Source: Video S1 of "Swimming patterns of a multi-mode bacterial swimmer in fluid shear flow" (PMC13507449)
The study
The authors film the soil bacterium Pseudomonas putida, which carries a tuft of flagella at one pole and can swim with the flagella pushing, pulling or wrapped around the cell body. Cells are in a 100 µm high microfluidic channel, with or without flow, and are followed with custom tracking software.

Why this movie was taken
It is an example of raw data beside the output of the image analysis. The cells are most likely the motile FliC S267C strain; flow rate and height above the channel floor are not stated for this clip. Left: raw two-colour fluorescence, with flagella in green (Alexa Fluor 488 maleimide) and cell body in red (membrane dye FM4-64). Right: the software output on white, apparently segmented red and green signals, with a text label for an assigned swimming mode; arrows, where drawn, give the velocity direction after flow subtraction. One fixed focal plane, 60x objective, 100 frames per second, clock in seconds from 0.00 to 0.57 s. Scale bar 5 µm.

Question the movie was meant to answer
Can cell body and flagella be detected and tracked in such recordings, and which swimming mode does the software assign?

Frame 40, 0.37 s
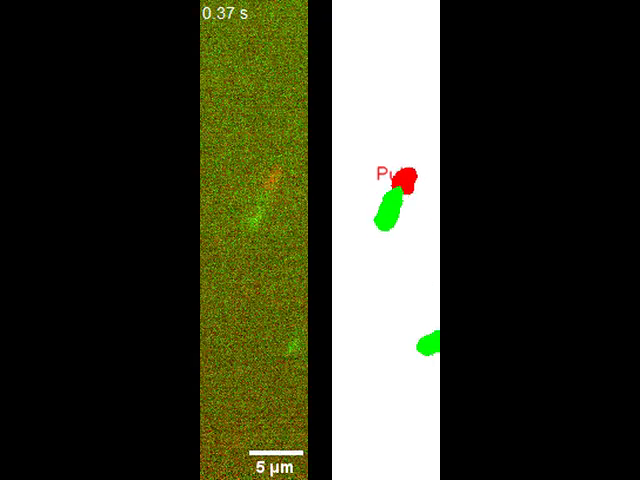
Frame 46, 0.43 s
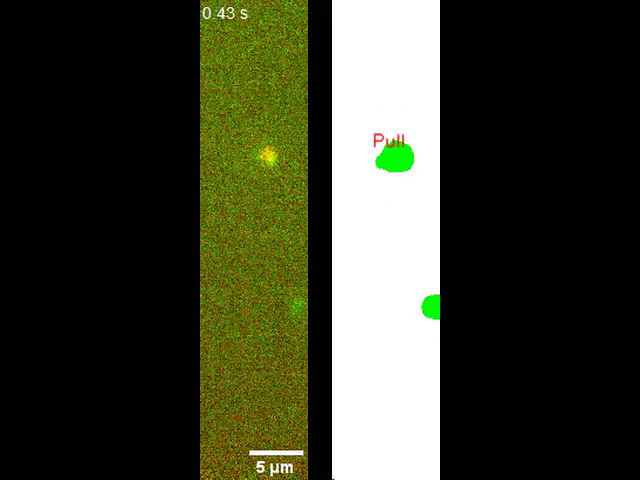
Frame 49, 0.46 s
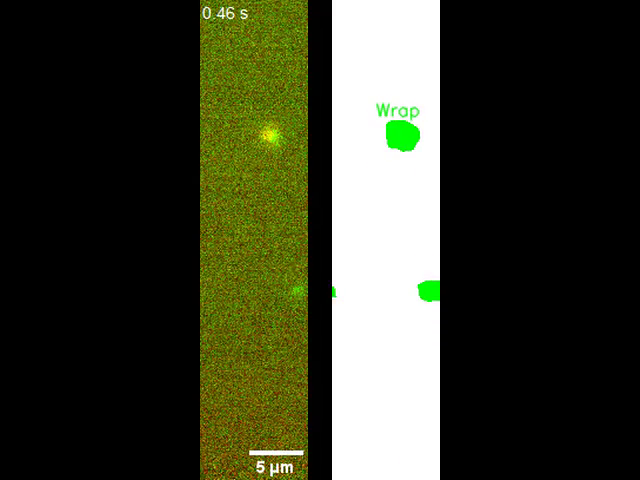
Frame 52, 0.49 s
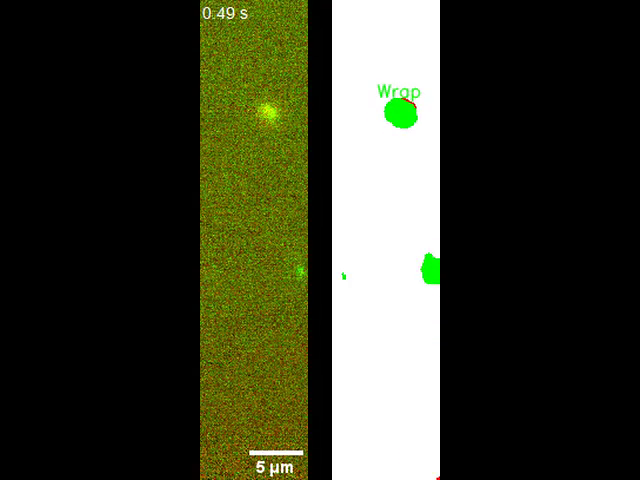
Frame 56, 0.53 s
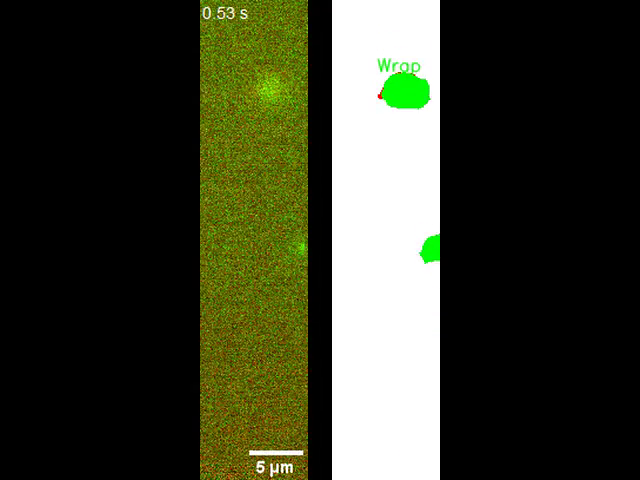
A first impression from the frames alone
Extended cell collapses onto its own body within about 20 ms, with tuft and body moving in opposite directions relative to the flow. Seen: at 0.41 s the cell is extended with a trailing tuft; at 0.43 s both labels share one round spot at about the body's former position. While the second tuft advances roughly 1.2 µm, the body hardly advances and the tuft centre advances about 3 µm. In the flow frame the tuft therefore jumps forward about 2 µm and the body recoils about 1 µm. The FM4-64 spot is rounder and brighter, so the body is probably near end-on. Inference: an internally driven, force-free event, such as a bundle bending at its base and starting to wrap, could fold the tuft forward and upend the body in one movement. Wrapping would then also reorient the cell out of plane. Rigid tipping would also bring the two labels together, so wrapping is unproven.

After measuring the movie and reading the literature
Swimming bacterium folds its tail and upends
In one recorded cell, a swimming soil bacterium goes within two hundredths of a second from stretched out in the image plane to a compact, nearly end-on spot, with its trailing flagella jumping forward while its body stalls; this fits, but does not prove, the flagella buckling and wrapping round an upended body as the authors' own simulation shows.

Pseudomonas putida swims with a tuft of flagella at one pole. When the motors turn clockwise the tuft first pulls the cell and may then wrap around it. The first reader noticed that the leading cell collapses to a spot within about 20 ms, tuft and body moving opposite ways relative to the flow.

What could not be tested comes first. This is one event in one cell; the other experimental movie shows only unwrapping. There is no non-motile control and no second focal plane, and the helix is not resolved. The cause is therefore inferred.

The event itself is real. Frames 44-46 are genuine 10 ms steps. The unseen 0.42 s frame is a clear intermediate: a shortened body with the tuft drawn up and overlapping it. Body-tuft separation falls from 3.7 to 1.4 to 0.1 µm. In those 20 ms the body advances 0.30 µm, the tuft 3.8 µm and a neighbouring cell's tuft 1.4 µm. The body's lag of 1.1 µm and the tuft's lead of 2.4 µm are the extremes of the track, though the neighbour is not a passive tracer. The body's projected length falls from 2.4 to about 1.1 µm while its red signal rises only modestly, so it is probably steeply tilted.

Opposite motion does not prove folding: any force-free object that shortens in projection shows it. Speed does more. At the paper's shear rates, up to 3 per s, flow could turn a rod by about 3 degrees in 20 ms, so passive tipping fails if this clip was taken under those conditions. Whether the tuft wrapped is less certain. For it: simultaneous compact red and green, matching an upright wrapped cell if the aperture is 0.9, and separation shrinking more than body or tuft at 0.42 s, under 3 SD. Against it: at aperture 0.6 a straight upright cell fits as well, and red later blurs before green, as an in-line tuft could produce, although the second recording shows this too. I put wrapping with upending at about 70% and active upending with an extended tuft at about 25%. The software's Wrap label cannot decide, as it needs only a projected distance below 1.1 µm.

The explanation is not new. Figure 1D shows what appears to be this cell in push, pull and wrapped states. The authors' simulation shows the flagellum buckling and the body turning out of the focal plane, and the text says so. Earlier fluorescence work described a strong bend at the bundle's base. What is left is the measured recoil and timing in one real cell.

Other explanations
A. Passive rigid tipping in the shear (under 2%). The paper's highest experimental shear is 3 per s, so flow turns a rod by at most about 0.06 rad (3.4 degrees) in 20 ms. Excluded if the clip was taken under the stated conditions, which is likely but not stated; the direct test (non-motile cells) could not be run.
B. Active upending with the tuft still extended along the optical axis, wrap label spurious (about 25%). For: projected distance under 1.1 µm is the only software criterion, so an end-on pusher or puller would be labelled Wrap; red defocuses before green after frame 51; at NA 0.6 its predicted widths fit. Against: separation stays at or below 0.28 µm for frames 46-57, so a straight cell (3.2 µm between centres) would have to stay within about 5 degrees of the optical axis for about 0.1 s; widths at NA 0.9 and unequal foreshortening at frame 45.
C. Tuft partly lost to defocus, only its base seen (folded into B). Against: green inside 1.35 µm rises from 10 to 28-31 thousand and total green does not fall.
D. Stage or flow jolt, duplicated frames, encoding or segmentation artefact (under 3%). Against: frames distinct, neighbour keeps moving, signal present in the raw panel. Clipping is negligible across the background, but single pixels in the displayed raw panel reach 255 in the frame checked.

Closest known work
Nearest: PMC13507449 (source, opened): same cell in Fig. 1D, same mechanism simulated in Fig. 7C. Left over: the measured displacements and timing in one real cell.
PMC5711944 (Hintsche 2017, opened): P. putida pull-to-wrap starts with strong bending of the bundle near the pole, then coiling; fluorescence near the cover slip, turning angle small and centred on 0. Differs: near a surface, no upending or recoil in the passages read.
PMC9021275 (Park 2022, opened in passages): simulated buckling and coiling above a torque threshold, 3D reorientation; no shear in the passages read.
PMC9765564 (stators, opened in passages): wrapped-mode statistics; non-motile double mutant.
PMC6158295 (Helicobacter suis, opened in passages): wrap-extend transitions filmed at 343 fps; bipolar species, swims the opposite way after wrapping.
PMC12820085 (abstract only): wrapping in narrow passages.

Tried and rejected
Opposite motions as proof of folding: rejected, since rigid force-free tipping gives them too. Relative defocus of red and green after frame 51 as proof of an in-line tuft: rejected, because mmc3 also shows red defocusing before green in both wrapped and extended states. Defocus widths as proof of wrapping: rejected, because at NA 0.6 the straight cell fits as well. Neighbour as exact flow tracer: not accepted (r = 0.11). Gaussian tuft fits in frames 27-28, when the tuft looks split, are unreliable. Rod-fit uncertainties at frames 46-47 are degenerate for the tuft, so only Gaussian values are used there. Not run: non-motile control, 3D or two-plane imaging, further events (no such data supplied).

